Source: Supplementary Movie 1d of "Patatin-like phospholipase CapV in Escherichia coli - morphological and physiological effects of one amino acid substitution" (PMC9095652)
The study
The authors overexpress the patatin-like phospholipase CapV, or a variant with one amino acid changed (CapV Q329R), from an arabinose-inducible plasmid (pBAD28) in Escherichia coli K-12 MG1655. They compare cell shape, swimming and other traits with cells carrying the empty plasmid.

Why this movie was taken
It is one of six live recordings (vector control, CapV and CapV Q329R, each at 4 h and 6 h after induction). By its file label and order, this one is the empty-vector control (MG1655 pBAD28) at 6 h. Cells were grown in tryptone broth at 37 °C with 0.1% L-arabinose and examined by light microscopy. There is a single panel. No fluorescent marker or stain is described for this movie, so colours in the image are not known to report anything. The file has 639 frames. Frame interval and scale are not stated, and no clock or scale bar is visible in the frames supplied.

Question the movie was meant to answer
What do the cells carrying the empty plasmid look like at this time point, and do they move, and if so how?

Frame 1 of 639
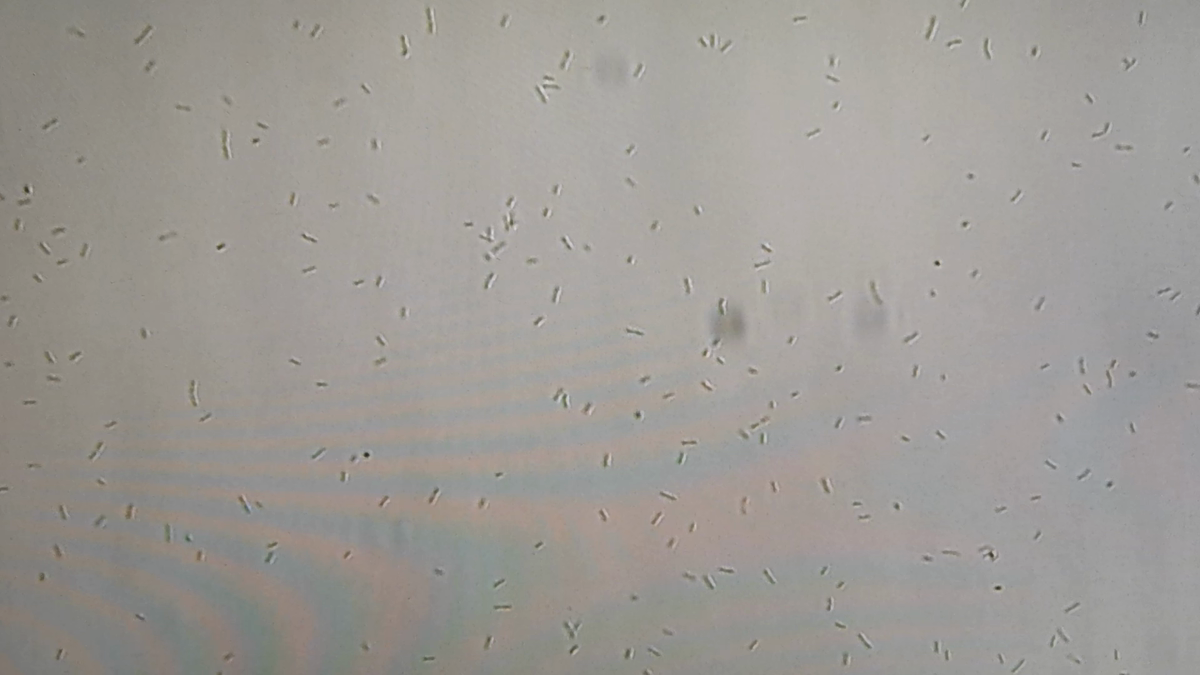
Each rod is an *Escherichia coli* cell, shaped by a stiff peptidoglycan wall. In this species MreB-guided synthesis lengthens the side wall, then the FtsZ ring builds a septum at mid-cell, so steady division keeps cells short. Motile cells turn helical flagella with ion-driven rotary motors: counterclockwise rotation bundles the filaments for a run, and a switch to clockwise, promoted by phosphorylated CheY, causes a tumble.

These cells carry pBAD28 with no capV insert. Arabinose acts through AraC to open the plasmid promoter, but no phospholipase is made, so this culture shows the shape and movement that sugar and plasmid alone allow. CapV or its Q329R variant, which the study links to filamentation, is judged against it.

After 6 h, division appears to be keeping pace with growth: nearly all cells are short, separate rods, with no long filaments. A few longer or slightly bent ones are probably predivisional cells or daughters still joined, and some close pairs may be recent siblings. Compact dots are probably rods seen end-on, tilted in the fluid, though debris is possible. The varied orientations fit free suspension, but one frame cannot separate swimming from Brownian motion or drift, and the flagella are too thin to see here.

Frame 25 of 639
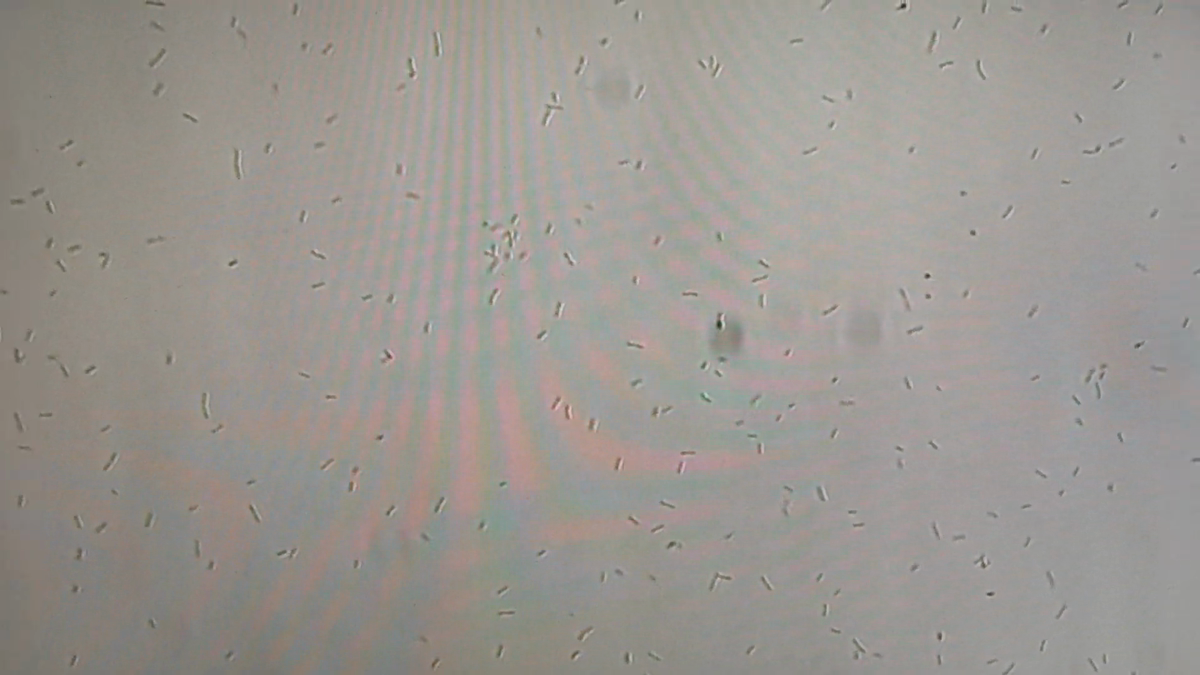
Just over half of these control cells keep their positions relative to one another, while the rest tilt, turn or travel. The slight convergence across the whole field is shared by the fixed dark blurs, so it is a change in camera view, not cell movement. Once it is discounted, one rod below the centre has still moved about two body lengths away from its former place among stationary neighbours, and the rod beside it swings through upright to make a V with the cell at its end.

A compact dot just above them turned into a short rod and came to lie close to another cell. This supports reading at least some dots as end-on cells, tipping in the fluid.

Brownian forces could produce the small motions, and weakly driven flagella may add to them. They cannot explain several fainter cells elsewhere that cover several body lengths, all toward the upper edge; a shared current in fluid off the glass is the likely cause. I can follow no clear run-and-tumble path. The many stationary rods are probably resting on or near the glass, which weakens my earlier suggestion of free suspension. The cells remain short.

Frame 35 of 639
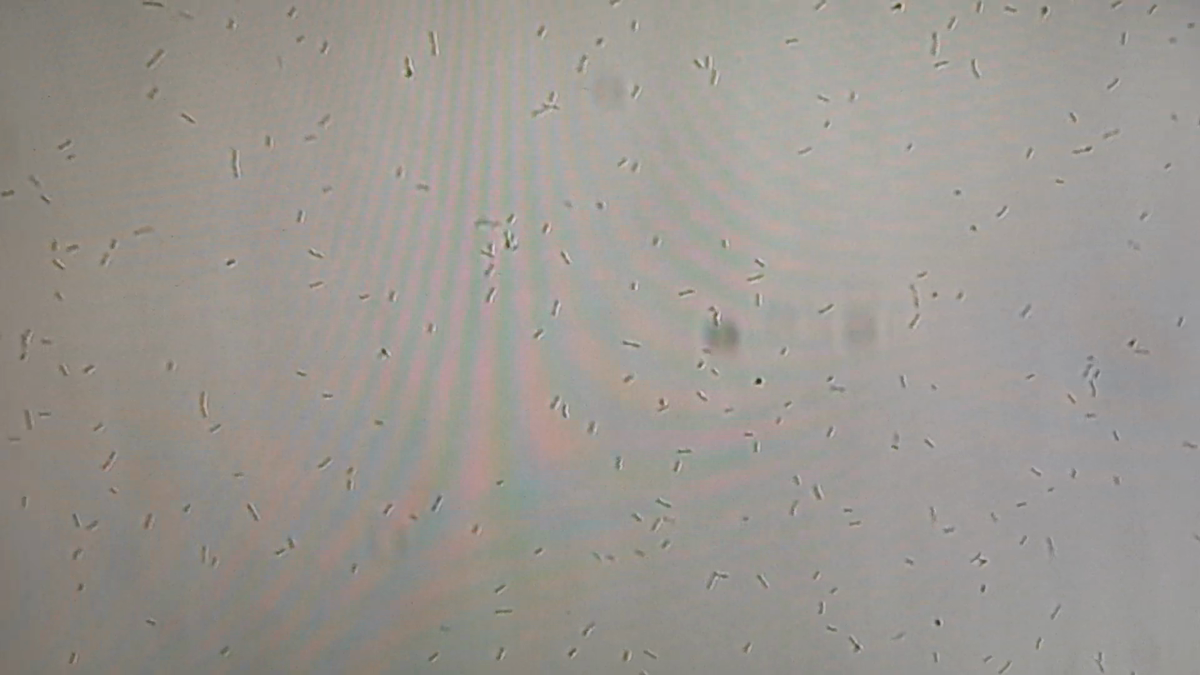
Loose cells are now being carried by a weak current in the fluid rather than clearly swimming. Below the centre, three faint rods, probably just out of the focal plane, move more than one body length in the same direction at a steady pace, keeping roughly their spacing. Sharp neighbours stay put once the small whole-field shift is discounted. Other faint cells elsewhere shift the same way. Independent runs and tumbles would scatter headings, so shared flow is the simpler explanation, and it may also account for some of the displacements I noted earlier.

Beside the trio, two overlapping cells come apart as one slides in that same direction, so this looks like separation of neighbours, not a division. A nearby rod swings to a steeper angle early on and stays there, and cells in the loose clusters reorient, probably through Brownian or flow torque; flagellar drive is not excluded. The cells stay short.

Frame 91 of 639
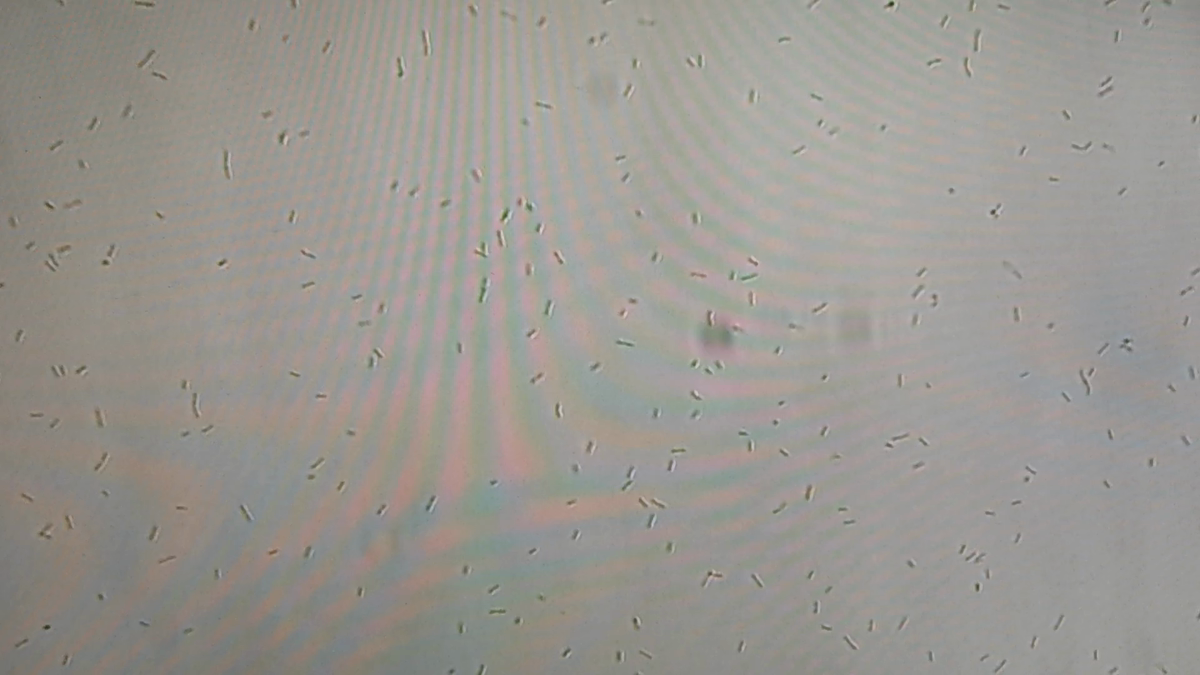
Some of these control cells now travel along separate headings, so the single shared current I favoured earlier cannot explain all the motion. Below and left of centre, one faint rod, probably just off the focal plane, glides diagonally for several body lengths. A sharper rod moves about four body lengths to meet another cell, while others only a few body lengths from these paths shift more slowly in nearly the opposite direction. Stationary rods among them provide the reference, with camera jitter discounted.

Persistent, divergent paths fit weak flagellar propulsion better than a uniform flow or random Brownian jitter, but currents that differ with depth remain possible. I see no clear tumble, and with no known frame interval, speed cannot be compared with typical *E. coli* runs.

Three touching or overlapping pairs in this area also separate. Their partners were probably loosely associated or recently divided, but I cannot see a septum being completed. The cells remain short.

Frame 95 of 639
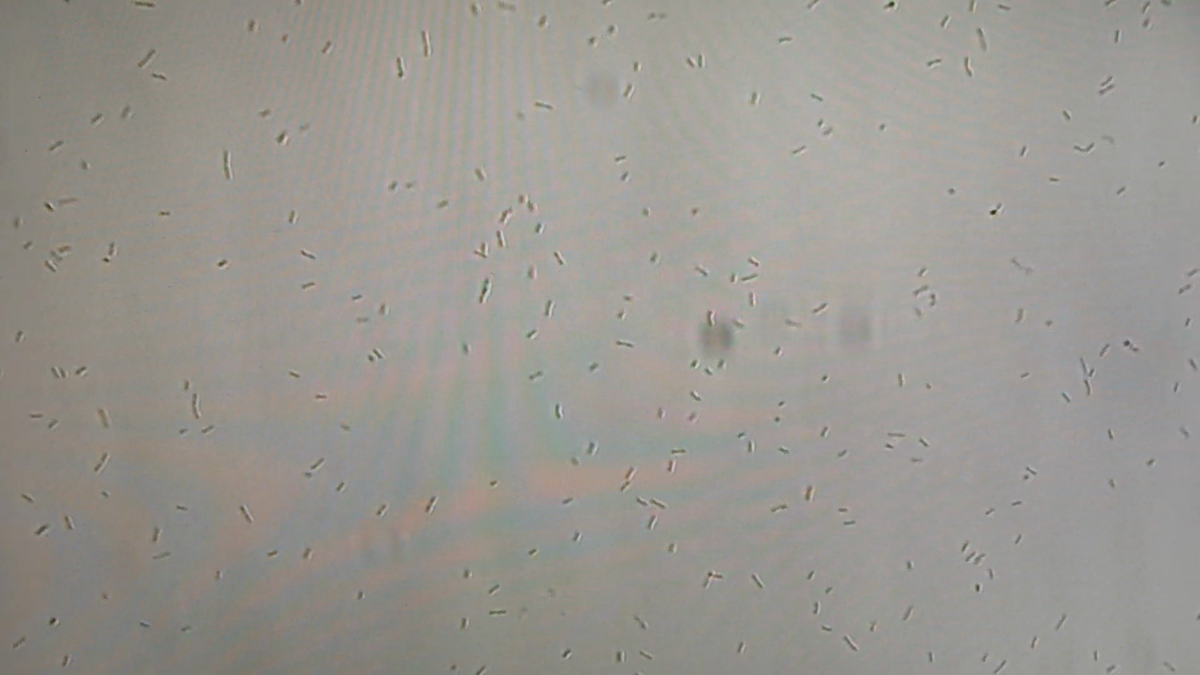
Over these few frames the control cells mostly stay in place, while a minority jiggle, tilt or shift by about a body length or less. This is what Brownian forces would produce in cells resting loosely near the glass. The fading of the broad bands across the field is an optical pattern, not a change in the culture.

Small changes in depth and angle stand out most. Above the centre, a short rod shrinks to a compact dot, probably by tipping toward end-on, the reverse of the dot-to-rod change I noted before. Below the centre, a small cell shifts about a body length as it blurs, so it is probably leaving the focal plane. A rod right of centre swings from nearly level to oblique.

No cell makes a clear run here, so this interval neither strengthens nor refutes the weak swimming suggested earlier; it is too short for that. The cells remain short, and I see no division.

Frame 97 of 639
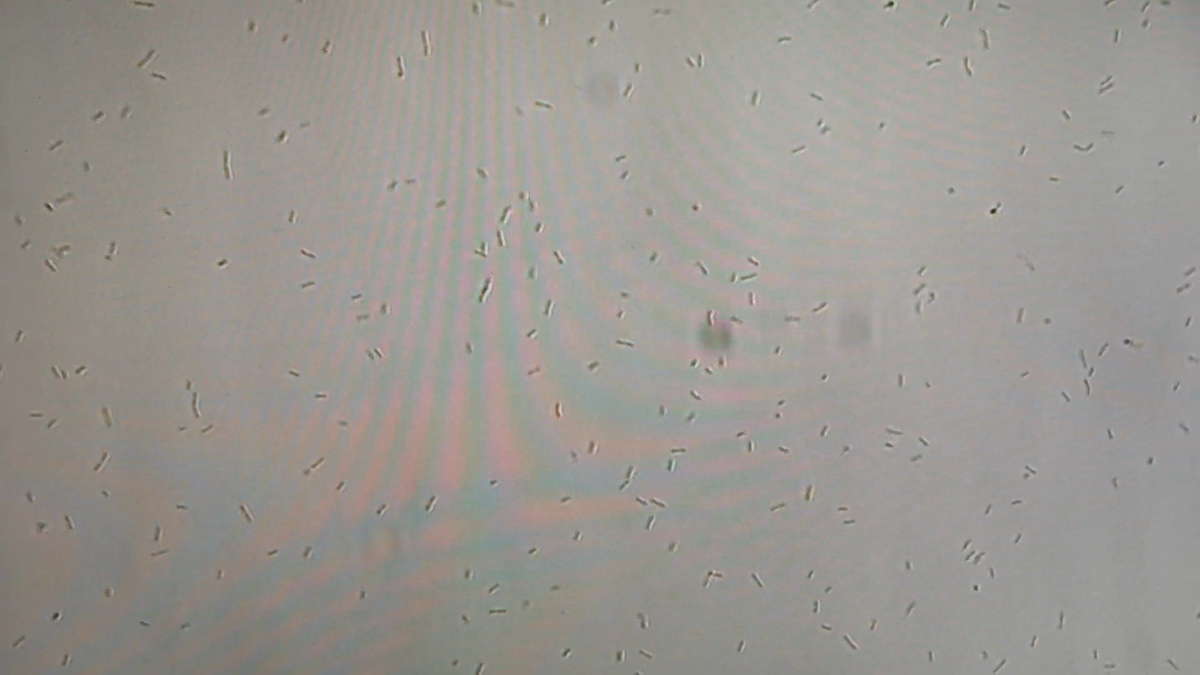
The control cells show only small, uncoordinated motions over what is probably a single new exposure. Most rods keep their places and angles, as expected for cells resting on or near the glass, while loosely held ones rock or change depth. Near the lower left edge, a sharp, dark rod blurs with almost no sideways shift, so it has probably lifted or tipped out of the focal plane. Below the centre, a faint smudge becomes a recognisable short rod, probably by levelling or moving closer to focus. Two rods near the bottom also swing from oblique to nearly upright.

Thermal buffeting is enough to explain these changes, though weak flagellar torque on a partly attached cell could look the same. No cell makes a run, and one step is too brief to test the divergent paths seen earlier. The stronger bands are optical, and paler cells within them need not have changed. The cells remain short, and I see no division.

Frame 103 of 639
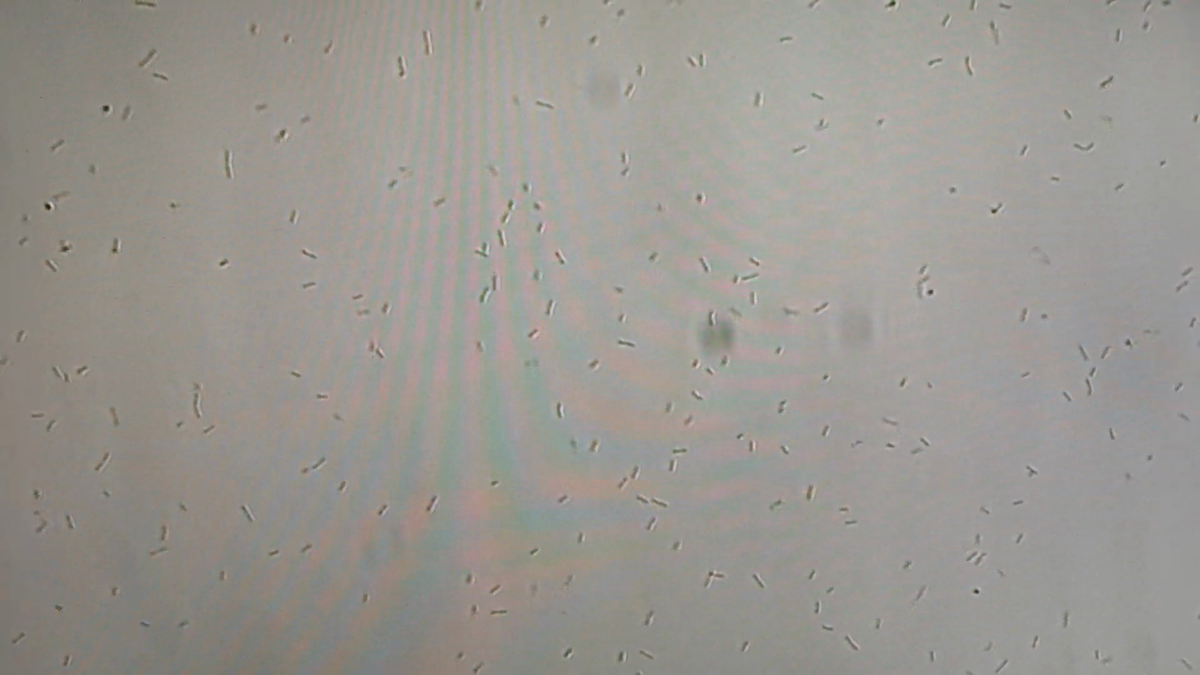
The control cells go on tipping and turning nearly in place, and the end-on reading of the dots gains support because the change now runs both ways within one interval. Near the upper left, a short rod shrinks to a dark dot, while near the lower left a dark dot opens into a small rod. Such quick reversals of apparent length suit a rigid rod tilting in depth, not growth or shrinkage.

Left of and above the centre, two overlapping rods turn apart until both outlines are distinct. They were probably loosely touching; I see no septum being completed. In a nearby pair, one partner foreshortens against the other. Below the centre, a faint cell creeps about a body length and swings from nearly level to upright, and another rod blurs, probably leaving the focal plane.

Brownian rotation can explain all this, though weak flagellar torque remains possible. Most neighbours stay put, no cell makes a clear run, and the cells remain short.

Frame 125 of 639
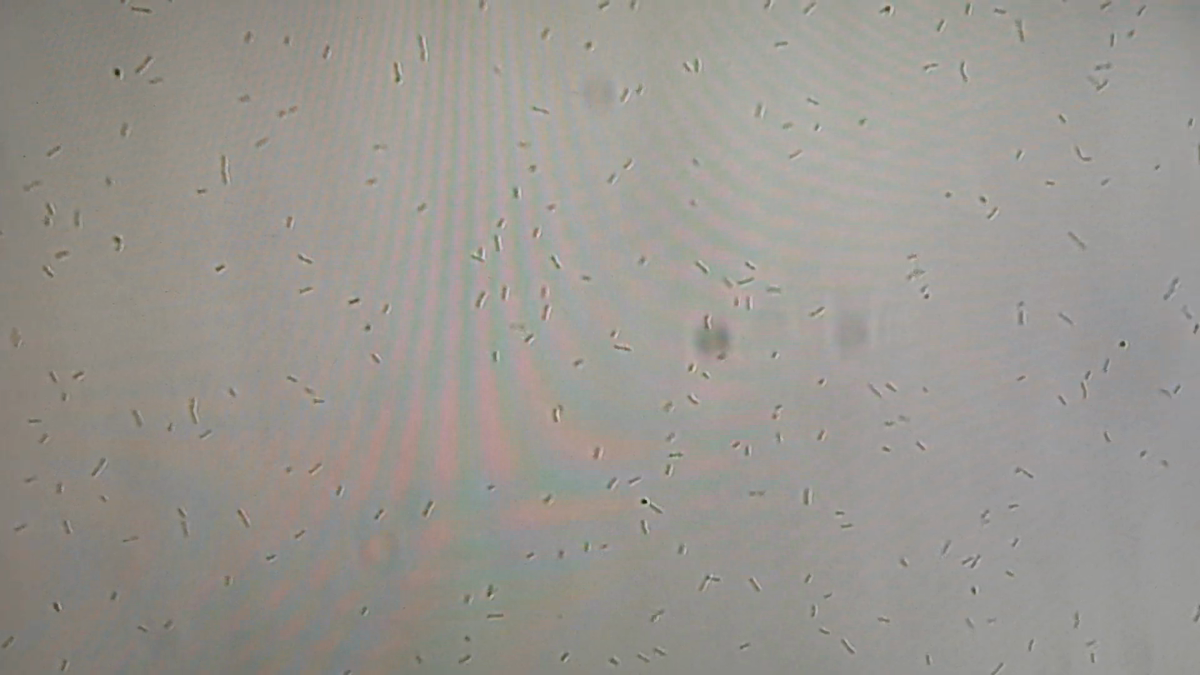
Slow fluid flow is probably carrying the loosely held control cells past neighbours that rest near the glass. In the lower-left half, several faint, slightly defocused cells move at a steady pace in broadly the same direction, up to about three body lengths, while sharp rods beside them barely move. One passes a stationary rod, another closes on a longer rod until they touch or overlap, and a third comes to lie across a neighbour. A dark dot farther left shifts the same way, so shared drift deserves more weight than I gave it at frame 91.

Flow may not explain everything: one small rod above these travels sideways by one to two body lengths, which weak flagellar drive or a different current at another depth could produce. I see no run-and-tumble.

Two touching pairs also separate, one partner leaving while the other holds its place. This fits loose contact, though recently divided siblings are possible. The cells remain short.

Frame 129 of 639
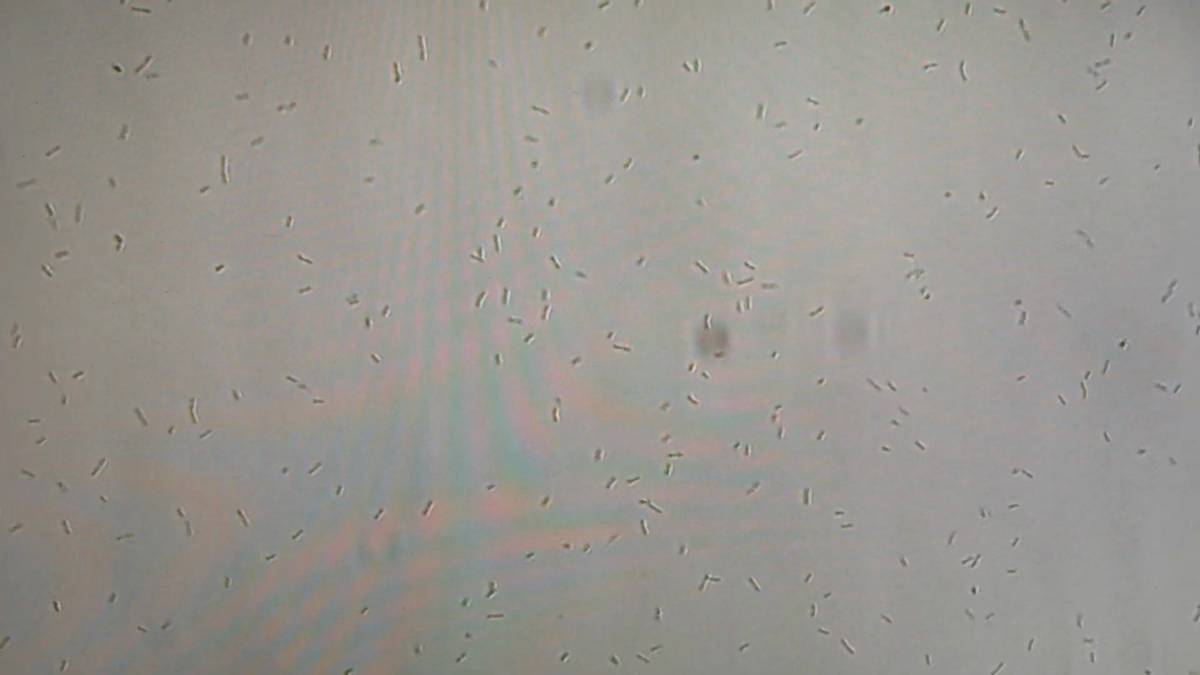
The loosely held control cells are mostly rotating in depth rather than travelling. Below the centre, a dark dot touching an oblique rod gives way to a short rod lying across or along that neighbour, and left of centre another dot lengthens into a rod nearly in place. Near the upper left edge, a third dark dot also becomes slightly elongated. A stiff cell tipping from end-on towards level explains these changes far better than growth, so even some of the darkest dots are probably cells, not debris.

Cells also cross the focal plane in both directions. Left of centre, a sharp rod blurs almost where it stands, while a faint smudge nearby resolves into a nearly level rod.

A few faint cells shift by about a body length or less, too little to test the shared drift I favoured at frame 125. Brownian rotation is sufficient, though weak flagellar torque is not excluded. Most rods hold their places and stay short, and no cell makes a clear run.

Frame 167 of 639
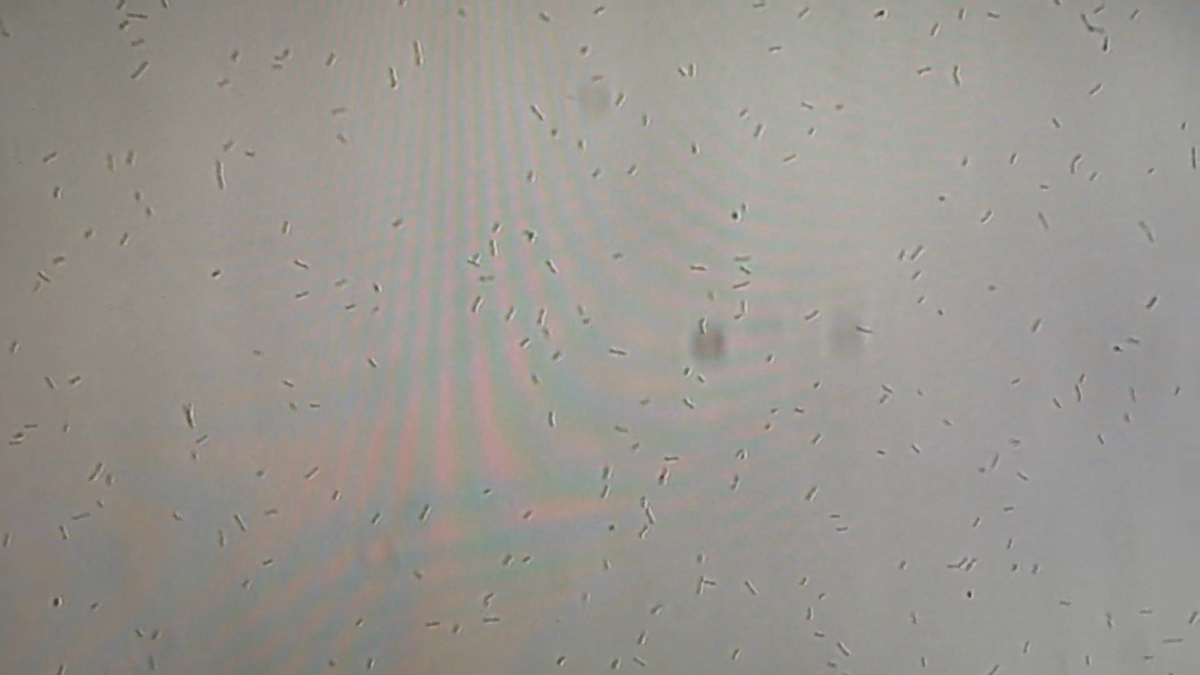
Shared fluid drift probably keeps carrying the loose control cells past neighbours held near the glass. In the lower-left half, two touching rods lie almost end to end at first, like one longer cell, then separate as one travels diagonally about three body lengths and its partner stays put. Farther down, another rod leaves a stationary neighbour on a nearly parallel heading. Both start slowly, then advance steadily without reversing or tumbling. Separate flagellar runs would not be expected to match so well, so this strengthens the drift reading from frame 125, though weak swimming is not excluded.

The first pair may be siblings finishing separation, but loose contact is equally possible; I see no septum. Left of centre, a small group also spreads and reorients at different rates, which suits Brownian motion added to flow. Near the lower left edge and in the lower right, two rods become compact dark dots almost in place, probably tipping end-on. Most cells remain short.

